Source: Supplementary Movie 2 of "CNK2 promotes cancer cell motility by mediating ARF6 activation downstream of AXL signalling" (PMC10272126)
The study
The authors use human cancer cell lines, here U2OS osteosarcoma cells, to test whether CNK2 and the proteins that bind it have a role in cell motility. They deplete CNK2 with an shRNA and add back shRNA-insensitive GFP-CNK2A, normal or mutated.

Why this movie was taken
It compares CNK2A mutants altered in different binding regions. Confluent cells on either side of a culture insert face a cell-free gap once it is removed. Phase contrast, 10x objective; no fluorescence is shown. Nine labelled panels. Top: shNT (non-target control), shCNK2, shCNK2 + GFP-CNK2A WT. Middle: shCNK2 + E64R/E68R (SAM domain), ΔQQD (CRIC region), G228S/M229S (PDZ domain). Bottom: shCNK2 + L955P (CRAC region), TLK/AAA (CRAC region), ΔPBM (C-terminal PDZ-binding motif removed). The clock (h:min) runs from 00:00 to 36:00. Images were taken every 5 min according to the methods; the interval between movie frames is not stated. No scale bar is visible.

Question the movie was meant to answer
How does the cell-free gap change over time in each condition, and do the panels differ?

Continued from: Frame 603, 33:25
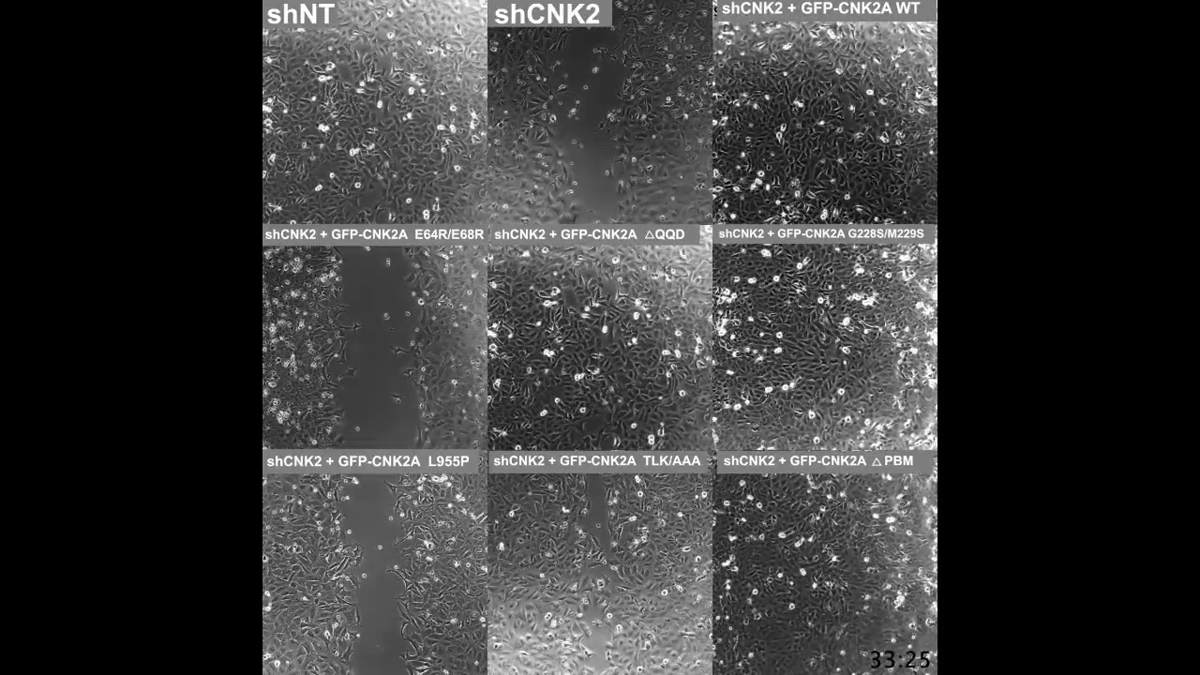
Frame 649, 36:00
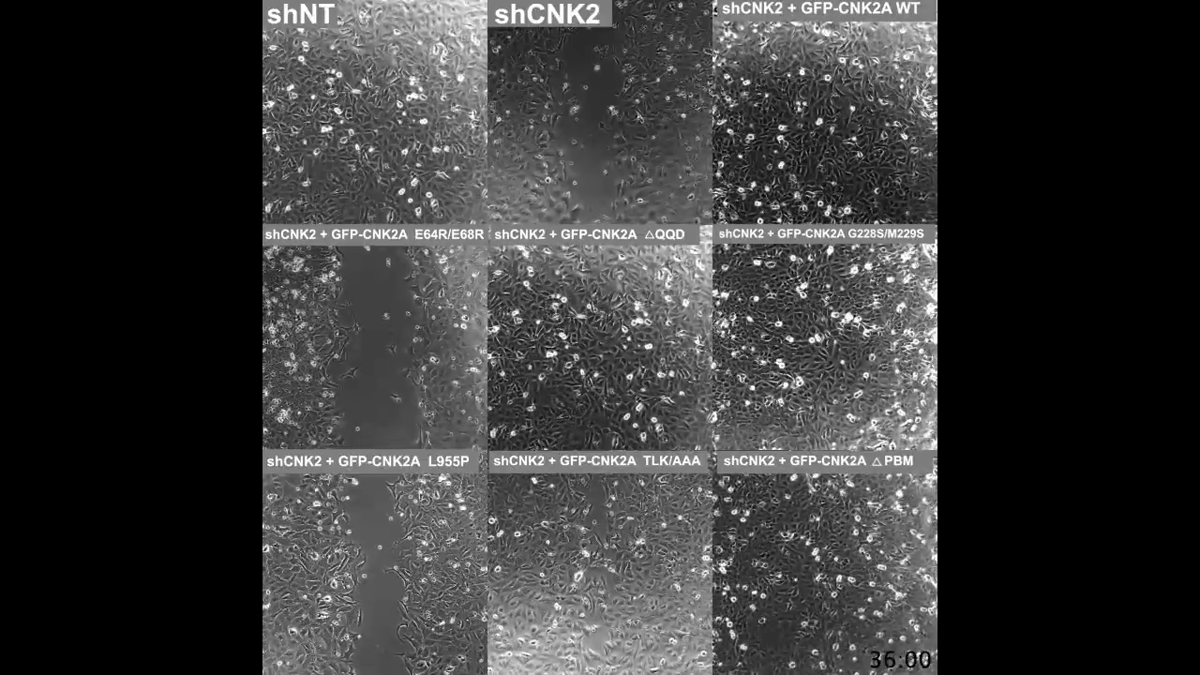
The faster sheets have finished migrating, and what remains is rearrangement within closed layers. shNT cells fill their last sparse patches, while WT, G228S/M229S and ΔPBM stay continuous. Cells along the former G228S/M229S seam remain elongated, so they have not yet lost the alignment of their inward movement. Bright round cells, probably mitotic, still turn over there.

TLK/AAA cells shrink both openings to narrow remnants, which looks like slowed migration about to complete. L955P and shCNK2 keep clear gaps, each having closed about three-fifths of the starting width by slow, continuing creep. E64R/E68R has closed little more than a quarter and has not advanced since about 20:50; its isolated cells change shape and partly retract without leading the sheet forward, fitting poor persistence or follower movement.

Overall, WT restores the closure lost with CNK2; the PBM is dispensable and the PDZ largely so, while the SAM mutant and L955P fail to rescue. SAM domains can bind one another to form polymers and heterodimers (PMC4105859), so a missing partner is a plausible cause. Expression levels are not shown and each condition has one field. shNT and ΔQQD are the same recording, so either the control or the CRIC mutant is missing here.

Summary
U2OS cells at a newly freed edge polarise and crawl into bare substrate while followers keep the sheet packed. CNK2 probably helps assemble the signalling behind that movement. Edges barely moved in the first hour, were scalloped by 04:40 and advanced steadily by 09:15. Opposing sheets were merging in WT and ΔPBM by 16:20. ΔPBM closed by 20:50; WT and G228S/M229S were essentially closed by 33:25, and shNT filled its last patches by 36:00. G228S/M229S cells beside the late openings pointed inward, favouring crawling over a purse-string, though actin was not imaged. TLK/AAA was bridged by 25:25 and kept only remnants at 36:00. shCNK2 and L955P crept throughout, each closing about three-fifths of its starting gap, so CNK2 depletion slowed migration without abolishing it. E64R/E68R started later, stalled by about 20:50 and closed little more than a quarter. Cells split in two in the closed ΔPBM layer, so division continued there.

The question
The movie answers partly. Panels clearly differ: by 16:20 WT and ΔPBM lead, and by 36:00 shNT, WT, G228S/M229S and ΔPBM are closed while shCNK2, L955P and E64R/E68R remain open. The open gaps began no wider than those that closed, so starting width does not explain the failure. WT restores closure; the PBM is dispensable, PDZ disruption largely tolerated, TLK/AAA slower, and E64R/E68R and L955P do not rescue. Two companion movies repeat the main contrast: shNT and WT CNK2A cells close by 36:00 and depleted cells do not. shNT and ΔQQD are one recording from 00:00 to 36:00, so either this control or CRIC is untested here. Single fields, unequal density and unseen GFP-CNK2A levels leave the cause unproved.

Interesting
First, E64R/E68R closes less than depletion alone here, but depleted cells in the companion movies closed only about 28% and 56%, so this may be field-to-field variation. The mutant could instead trap partners in inactive complexes, or its rounded cells could mean poor health. Low confidence; express it in undepleted cells at matched levels, with viability and adhesion assays.

Second, L955P and TLK/AAA, both in the CRAC region, behave differently: L955P tracks depletion while TLK/AAA nearly closes. Cytohesins are candidate partners: other CNK proteins recruit them to membranes (PMC7109135), CNK3 is needed for cytohesin-dependent Rac activation and for migration (PMC3599651), and CYTH2 binding protects CNK2 from degradation (PMC8774548). L955P could therefore lose binding, stability or both. Fairly confident of the difference, not its cause; compare protein levels, localisation and pull-downs.

Third, many L955P edge cells, and some E64R/E68R ones, are elongated or pointed yet do not lead their sheets forward; depleted cells in a companion movie look similar. Weak lamellipodia, persistence or follower crowding could explain this. Both sheets also show about half as many brief roundings per covered area as shNT or WT, so reduced division may contribute. Moderate confidence in the appearance, low in mechanism; track single cells, image actin and adhesions, and repeat with matched density and division blocked.

